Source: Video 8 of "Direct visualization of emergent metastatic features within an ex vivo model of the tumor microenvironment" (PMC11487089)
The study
The authors built the 3MIC, a small culture chamber open to fresh medium on one side only. A layer of "consumer" cells on its ceiling uses up nutrients and oxygen, so spheroids embedded in extracellular matrix below them experience different metabolic conditions depending on their distance from the opening. Spheroids are imaged live, with or without stromal cells.

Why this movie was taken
It is a triple co-culture of mouse cells. Mixed spheroids of Lung KP lung adenocarcinoma cells (magenta) and SVEC endothelial cells (cyan) sit in matrix with bone marrow-derived macrophages (yellow). Left panel, labelled "Well-nurtured"; right panel, labelled "Ischemia". The colours mark cell type; the exact dyes or reporters are not stated for this movie. Spinning disk confocal, 10x objective, one frame every 30 min; the printed clock runs from 24.0 to 66.5, read as hours. No scale bar is shown.

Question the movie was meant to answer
How do the shape of the spheroid and the positions of the three cell types change over time, and do the two conditions differ?

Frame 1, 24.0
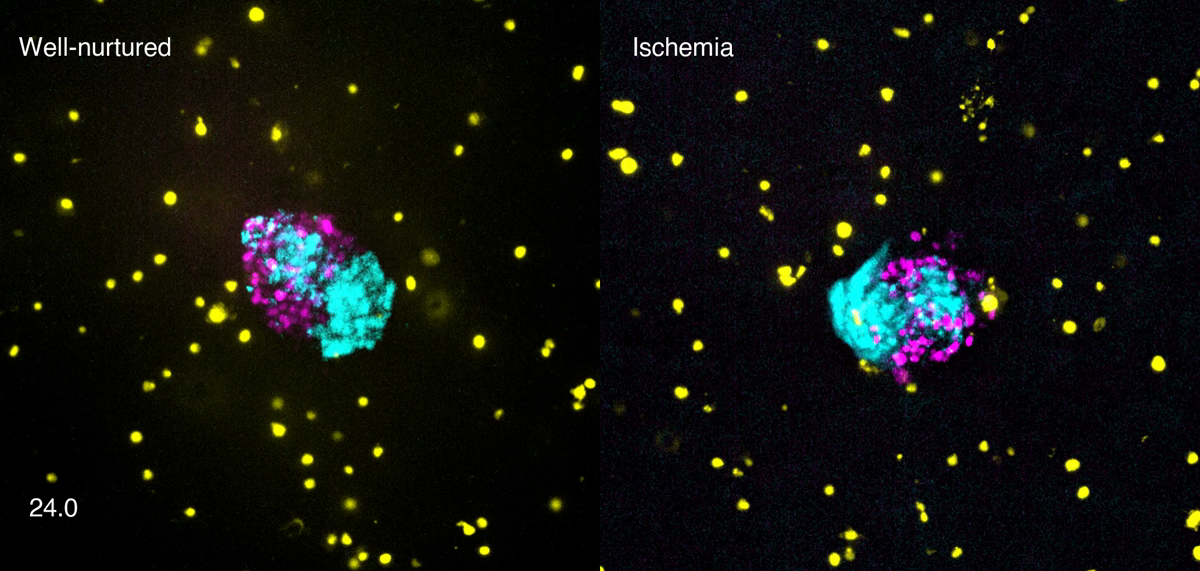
Each spheroid is a small piece of artificial tumour: Lung KP carcinoma cells and SVEC endothelial cells held together by cell-cell adhesion, in matrix seeded with bone marrow-derived macrophages. Near the chamber opening, fresh medium supplies oxygen and nutrients. Deeper in, the consumer cells deplete them and waste such as lactate should build up, as in tissue far from a vessel. In other work, hypoxia and acidity loosen tumour cell adhesion and promote migration, while macrophages can remodel matrix and endothelial cells can sprout. The movie tests whether ischemia changes how these three cell types hold together or disperse.

At 24 h both spheroids are still compact, and the two lineages are already partly segregated: a nearly pure endothelial lobe adjoins one where tumour and endothelial cells mix. Differential adhesion could produce this, but so could uneven assembly. In ischemia the endothelial lobe forms a streaked cap drawn out to a point, suggesting aligned, elongated cells, and a few tumour cells lie just outside the opposite edge. Most macrophages are rounded and scattered singly in both conditions; a few touch or overlap the ischemic spheroid, though overlap alone does not prove infiltration. With one spheroid per condition, these starting differences cannot yet be credited to ischemia.

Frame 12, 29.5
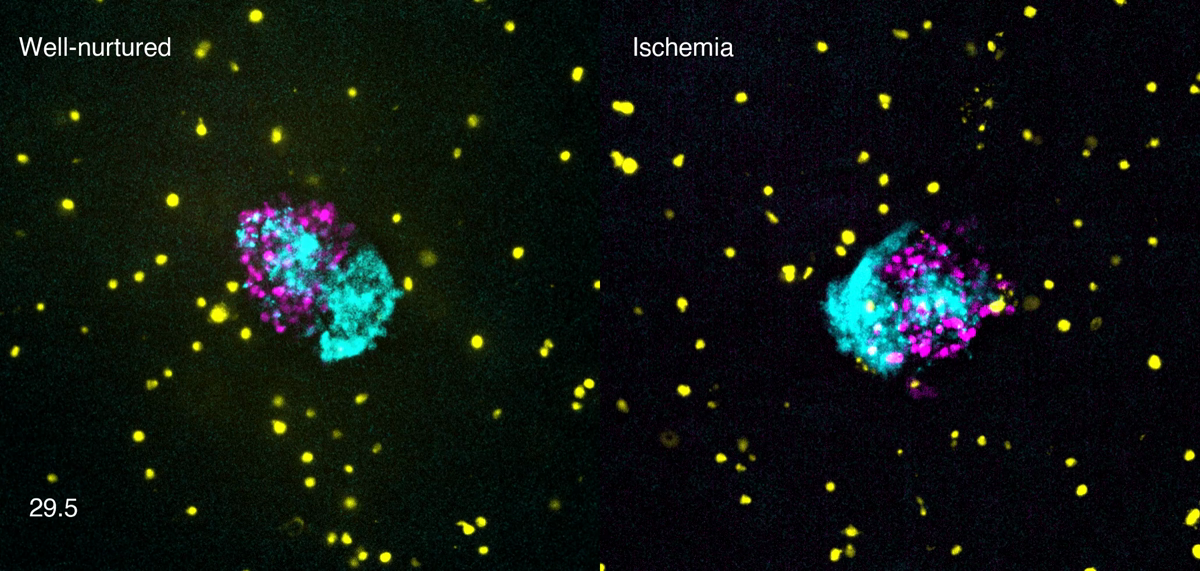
In ischemia, the tumour-rich side is loosening while the endothelial side stays together. Lung KP cells become more widely spaced and extend into an uneven edge, with a small point forming around an active macrophage. It changes shape, touches tumour cells, grows a short process by about 29 h and shifts slightly outward with the edge, while a dimmer macrophage beside it moves away by about a quarter of a spheroid width. A tumour clump below also separates further from the body, overlapped by another macrophage. Weaker tumour cell adhesion plus crawling would explain the loosening; whether these macrophages help by remodelling matrix is unresolved. The endothelial cap's tip swings gradually over the tumour side, as if its cells, probably still joined, were sliding or pulling collectively.

The well-nurtured spheroid also rearranges, so remodelling is not unique to ischemia: a cleft deepens between its lobes and tumour cells become more evident around the mixed lobe, though its borders stay fairly compact. Sorting by adhesion fits. Around both spheroids most macrophages creep inward from all sides, by about 4% of the starting spheroid width in ischemia and 2% here. So shared a shift looks more like matrix being drawn in than recruitment.

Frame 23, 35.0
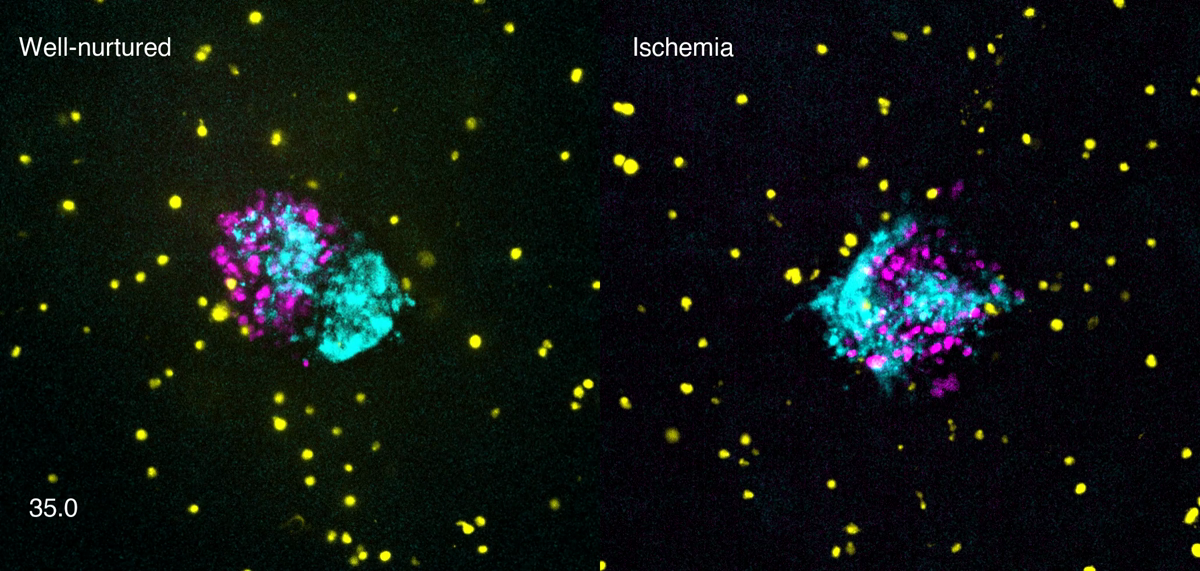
In ischemia, the endothelial cells have begun to invade too, so the earlier contrast between a loosening tumour side and a cohesive endothelial side no longer holds. From about 30.5 h, SVEC cells push a pointed projection into the matrix from the outer side of the cap; it later branches, and shorter spikes follow along the cap's lower edge. By 35 h the dense cap looks frayed. This resembles sprouting, in which leading cells pull on matrix while followers stay attached; hypoxia-induced VEGF is a plausible driver, but untested here. Endothelial signal also enters the opposite point beside tumour cells, suggesting a mixed invasive front. The macrophage there extends thin processes around 31 h, so it is probing its surroundings, while the tumour clump below remains separate.

In the well-nurtured spheroid, Lung KP cells spread outward around an endothelial-rich core, through growth, migration or flattening. The pure endothelial lobe stays rounded, with only small bumps on its outer edge. The expanding tumour rim reaches macrophages that move far less than it does, so this new contact mostly reflects spheroid expansion. Macrophages around both spheroids keep creeping inward, about twice as far in ischemia.

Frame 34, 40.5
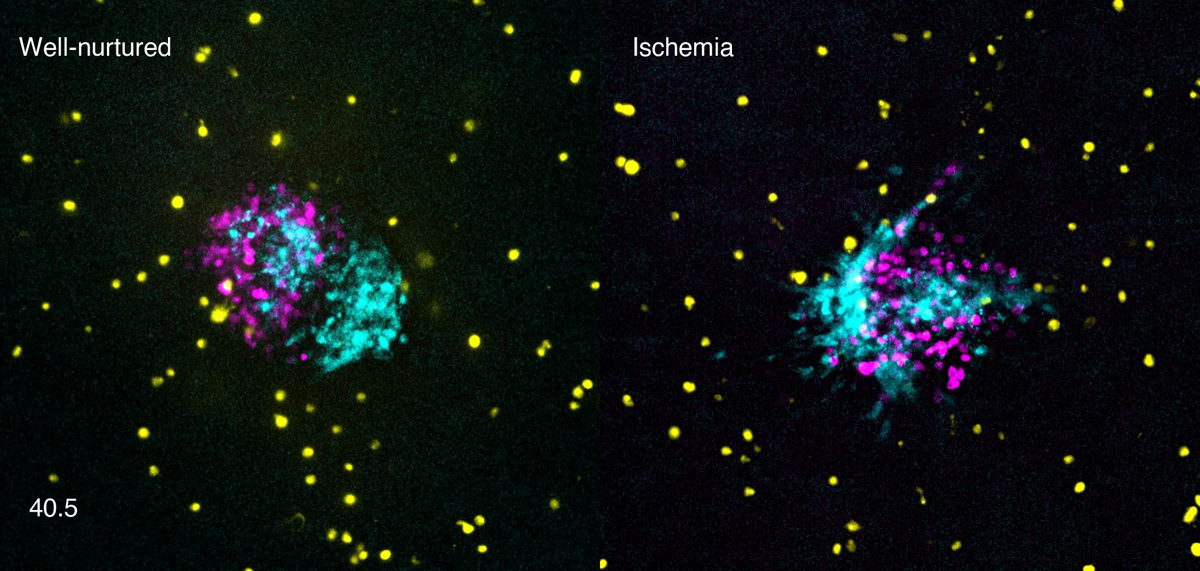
In ischemia, endothelial invasion shifts from a few attached spikes to dispersal around much of the spheroid. SVEC cells line up radially, and some elongated bodies lie beyond the outer and lower edges with no visible link to the cap, either detached or joined out of plane. Between about 38.5 and 40.5 h, the cap's upper end sends out a straight strand carrying tumour signal, past a macrophage that stays put and up to tumour cells already outside. Tumour and endothelial cells may be sharing a track of tension-aligned matrix, though who leads is unclear. The opposite mixed point also extends past its macrophage, which hardly advances but shrinks and dims, through death, lost label or a change of depth; this weakens the case for macrophages towing the front. The lower tumour clump now resolves into separate cells, partly perhaps by coming into focus.

The well-nurtured endothelial lobe also loosens, losing its dense lower edge, while tumour cells spread farther outward and one overlaps a macrophage at the rim. Both lobes nevertheless remain recognisable without long strands, so the conditions increasingly differ in invasion style, although with one spheroid each. Other macrophages keep creeping inward around both.

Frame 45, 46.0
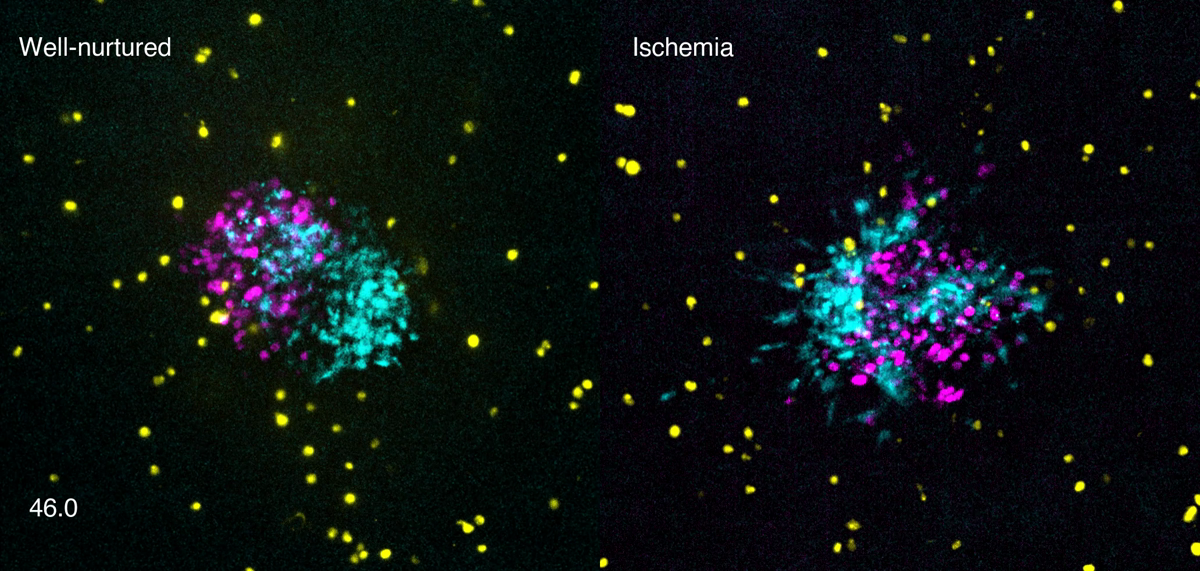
In ischemia, endothelial invasion becomes increasingly single-cell. The dense SVEC cap breaks into radially aligned, elongated cells with dark matrix between them. One cell already detached beyond the cap's lower outer side moves steadily outward from about 42.5 h, by roughly half the starting spheroid width, and passes a distant macrophage. This persistence suggests active crawling rather than passive loosening, probably with weakened endothelial junctions.

The mixed strand does not last. Its endothelial part shortens and thickens into blunt pieces, while Lung KP cells scatter as individuals around and beyond the nearby macrophage. Tumour cells can therefore remain outside without a continuous endothelial strand, although links out of focus are possible. The lower tumour clump tightens by about 41.5 h and spreads again after 44 h, so some tumour cells still cohere. At the mixed point the fading macrophage is reduced to small pieces, which suggests it died or broke up.

In the well-nurtured spheroid, endothelial signal increasingly bridges the two lobes and the lower edge grows short spikes, but dispersal stays limited. Two macrophages beside the ischemic cap shift relative to each other; elsewhere macrophages still creep inward in both conditions, but at about half the earlier pace.

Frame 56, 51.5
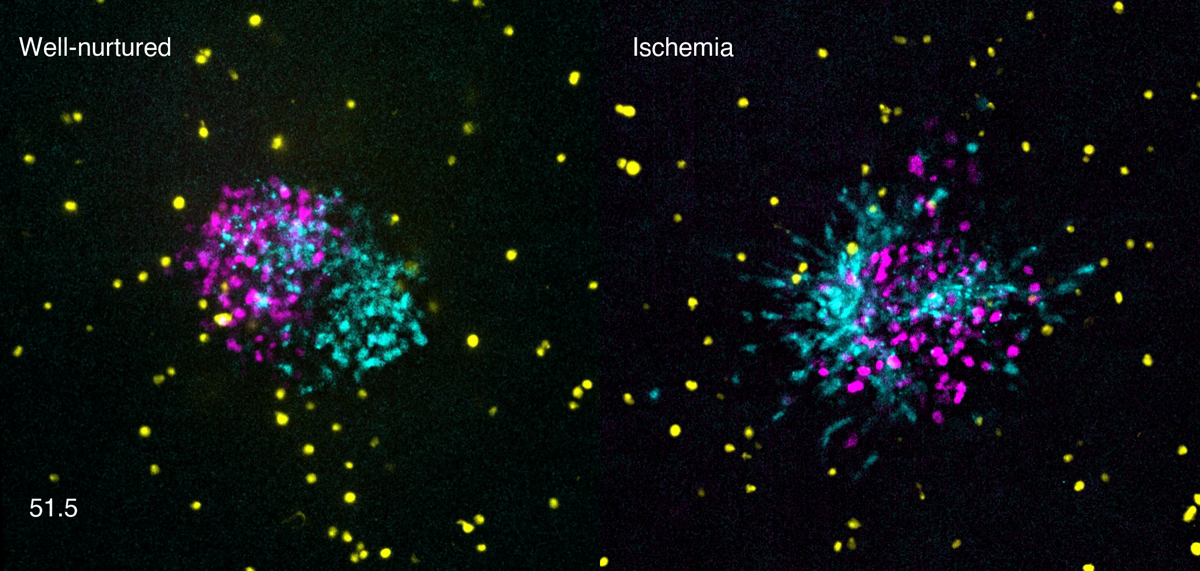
In ischemia, endothelial cells now lead the invasion on several sides. From about 48 h, SVEC cells at the mixed point stretch into straight processes and bodies that pass the macrophages there, while Lung KP cells follow behind and one overlaps a macrophage that stays put. Cells around the cap keep lengthening radially, and those below move farther out. Escape in so many directions fits crawling along matrix pulled into radial tracks by the spheroid, more than chemotaxis toward the opening alone; the fibres are not visible here.

Lung KP cells mostly stay rounded and spread within this endothelial fringe. Beyond the cap's upper end some gather into a small cluster by about 49 h, near a rounded SVEC cell, and from about 51 h another tumour cell overlaps the macrophage beside the cap. Contact, uptake or stacking in depth could each explain such overlaps.

The well-nurtured endothelial lobe also opens into clumps with gaps and advances slightly, without long radial processes. Its tumour lobe fills in as tumour signal covers about half as much area again, through growth or cells coming into focus. The inward creep of macrophages slows further in both conditions.

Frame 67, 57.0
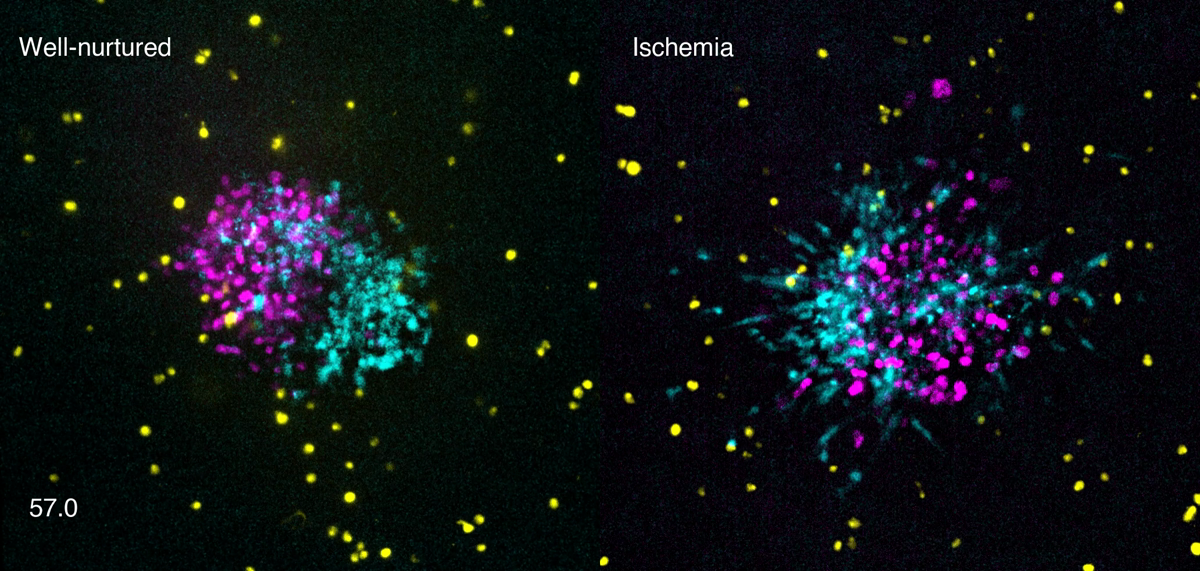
In ischemia, Lung KP cells now also invade collectively without visible endothelial guides. The small tumour cluster beyond the cap's upper end moves steadily outward throughout the interval, by about two thirds of the starting spheroid width, and ends compact. A lone Lung KP cell goes ahead of it, then falls back level by 57 h, so a tumour cell may have pioneered the path. Nearby macrophages stay put and other tumour cells there do not travel with it, so bulk matrix drift is unlikely. Cells probably remain joined while the group pulls on matrix; SVEC cells lie beside and behind it, and an earlier track or out-of-focus contact could still guide it.

At the mixed point, tumour cells advance to lie beside the endothelial processes, which break up and gain little ground. The cap thins further, tumour cells appear within its lower fringe, and separate SVEC cells reach farther below. The lineages interleave there, without mixing more across the whole spheroid.

In the well-nurtured spheroid the tumour lobe keeps filling in and stays rounded, while the endothelial lobe stays clumpy. One large macrophage at the tumour rim, nearly fixed until now, moves into the lobe between about 51.5 and 54 h, still overlapping tumour signal, so some macrophages do infiltrate. Most others have almost stopped.

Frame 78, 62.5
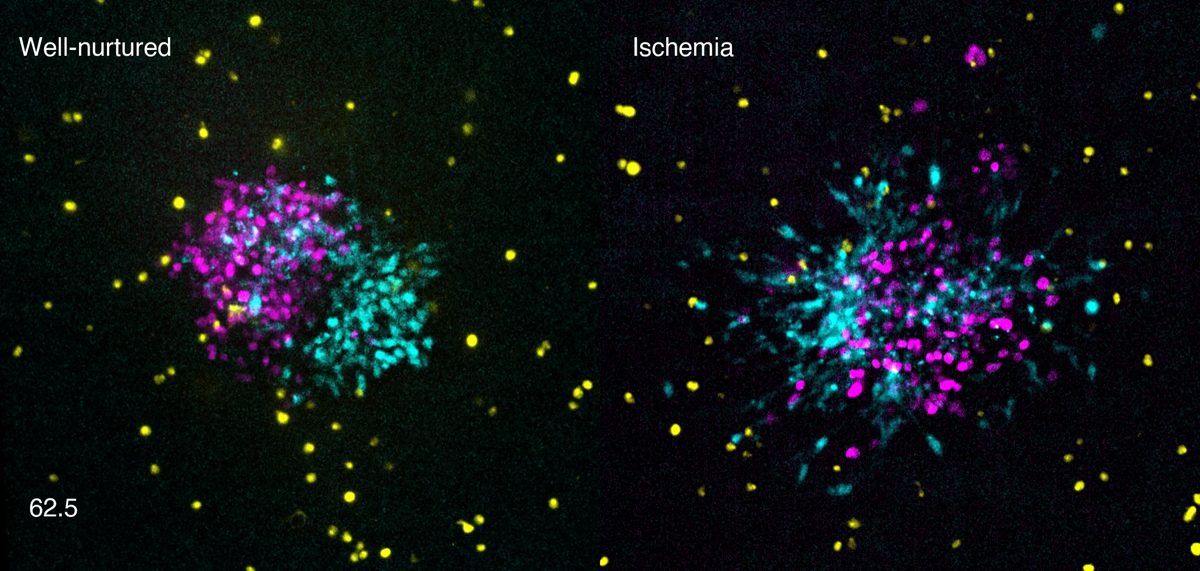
In ischemia, tumour cell escape becomes more collective but less steady. The leading Lung KP cluster moves outward until about 59 h, then stalls and slips back slightly beside a macrophage. It stretches, opens around it, and by 62.5 h is compact again. Its cells probably keep their junctions while changing shape; the macrophage could be an obstacle, an adhesion site or a chance overlap in depth. Closer to the body, tumour cells that were apart gather into a second loose group and advance, as if dispersed cells can re-adhere.

SVEC cells keep separating. One elongated cell at the cap's upper end shortens into an oval and pulls clear of a stationary macrophage by 61.5 h. At the same time an irregular SVEC cell beyond the mixed point rounds up and brightens in place. Rounding could mean lost matrix grip, division or death.

The well-nurtured endothelial lobe now resolves into distinct short cells, so its packing loosens too, yet both lobes hold their places. The large macrophage inside its tumour lobe loses its rounded outline and intermingles with tumour signal, as spreading, uptake of tumour material or breakdown could do. Most macrophages remain stationary.

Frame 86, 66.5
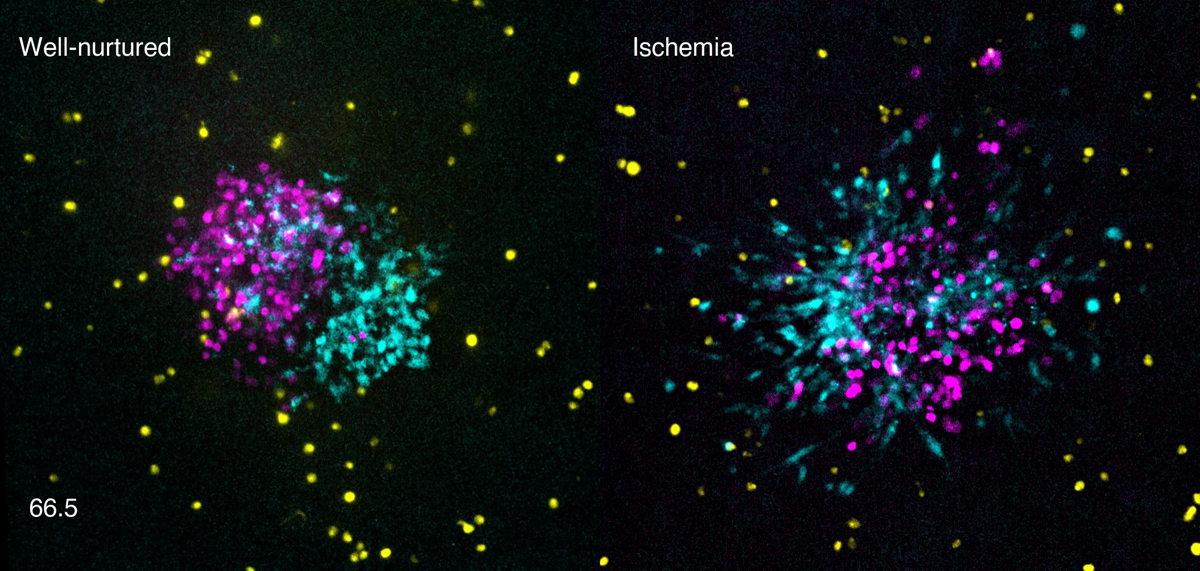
In ischemia, endothelial cells switch between compact and stretched shapes as they crawl. The oval SVEC cell at the cap's upper end re-elongates and gains a little ground, so its rounding was not death. Another, above the mixed point, leaves the macrophage it was touching, stretches outward around 64 to 64.5 h, then shortens farther out, as if its front grips matrix before its body follows. The bright cell that rounded up nearby has now stayed round and in place for five hours, too long for typical mitosis; it may be poorly attached or dying.

Lung KP cells use several modes. The leading cluster mostly shifts sideways, the second group splits into a tight pair and looser cells ahead, and lower-edge cells gather into a clump. From about 63.5 h, tumour signal again covers the stationary macrophage at the cap's upper end, as it has repeatedly since about 51 h; contact, engulfment or stacking in depth are all possible.

The well-nurtured endothelial lobe becomes more netlike, but both lobes persist. The movie ends with radial dispersal only in ischemia and almost no macrophage movement, from one spheroid per condition.

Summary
Tumour (Lung KP) and endothelial (SVEC) cells share a spheroid, and adhesion, matrix traction and metabolic state probably decide whether they stay packed or invade. At 24 h both spheroids are compact, with lineages partly segregated into lobes.

In ischemia, Lung KP cells loosen first (29.5 h). SVEC cells sprout from about 30.5 h, and by 46 h the endothelial cap is breaking into radially aligned, elongated cells. SVEC cells lead several fronts by 51.5 h. Lung KP cells mostly stay rounded, but one cluster travels about two thirds of a spheroid width outward by 57 h without visible endothelial guides. By 66.5 h the spheroid is a radial spray.

The well-nurtured spheroid also spreads and its endothelial lobe becomes netlike, but both lobes persist.

Most macrophages creep inward together until about 50 h, more like markers carried by matrix than recruited cells. A few are active: at the ischemic mixed point they extend processes and move, and a well-nurtured one enters the tumour lobe after 51.5 h. Hypoxia, acidity and VEGF remain plausible, untested drivers of the dispersal.

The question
The movie answers partly: the difference between these two spheroids is clear, but one per condition cannot establish that ischemia causes it. At 24 h both are compact, although the ischemic endothelial cap is already streaked and pointed.

At 35 h only the ischemic spheroid has pointed invasive projections. By the end its outermost SVEC and Lung KP cells lie about three times as far from the centre as at the start, against about 1.6 times in the well-nurtured spheroid, which is larger and looser but still two-lobed.

Macrophages remain mostly scattered in both, without obvious accumulation or leadership; their signal fades, more in ischemia, from label loss, death or depth. Single-view imaging leaves depth, true contact and infiltration unresolved.

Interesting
1. Macrophages on all sides shift toward each spheroid, mostly before 46 h: within two spheroid widths by about 15% of the starting width in ischemia and 7% when well nurtured, and less farther away. Contracting spheroids draw collagen inward in this way (PMC7192581), and the resulting radial fibres can guide endothelial migration (PMC4773852). I am sure of the shift, moderately of the cause; gel settling or directed crawling could contribute. Track embedded beads, image collagen if present, and inhibit myosin II.

2. The ischemic Lung KP cluster travels, deforms beside a macrophage and stays together, while SVEC cells escape mostly singly and elongated. In companion movies with macrophages but only one of these lineages, ischemic spheroids also send out cells or strands but keep a compact core, SVEC sprouts appearing only around 47 to 51 h. Contact between lineages may therefore promote break-up, though these are single spheroids. Image E-cadherin and VE-cadherin live, and vary the tumour-to-endothelial ratio.

3. Well-nurtured lineages sort further apart as they spread, whereas in ischemia the separation between lineage centres, relative to spheroid spread, nearly halves by 35 h and stays low, although neighbouring cells remain patchy by type. Nutrients may preserve adhesion-based sorting, or starting geometry may dominate. My confidence is low. Start from uniformly mixed spheroids, vary oxygen, glucose and pH separately, and measure mixing in three dimensions.

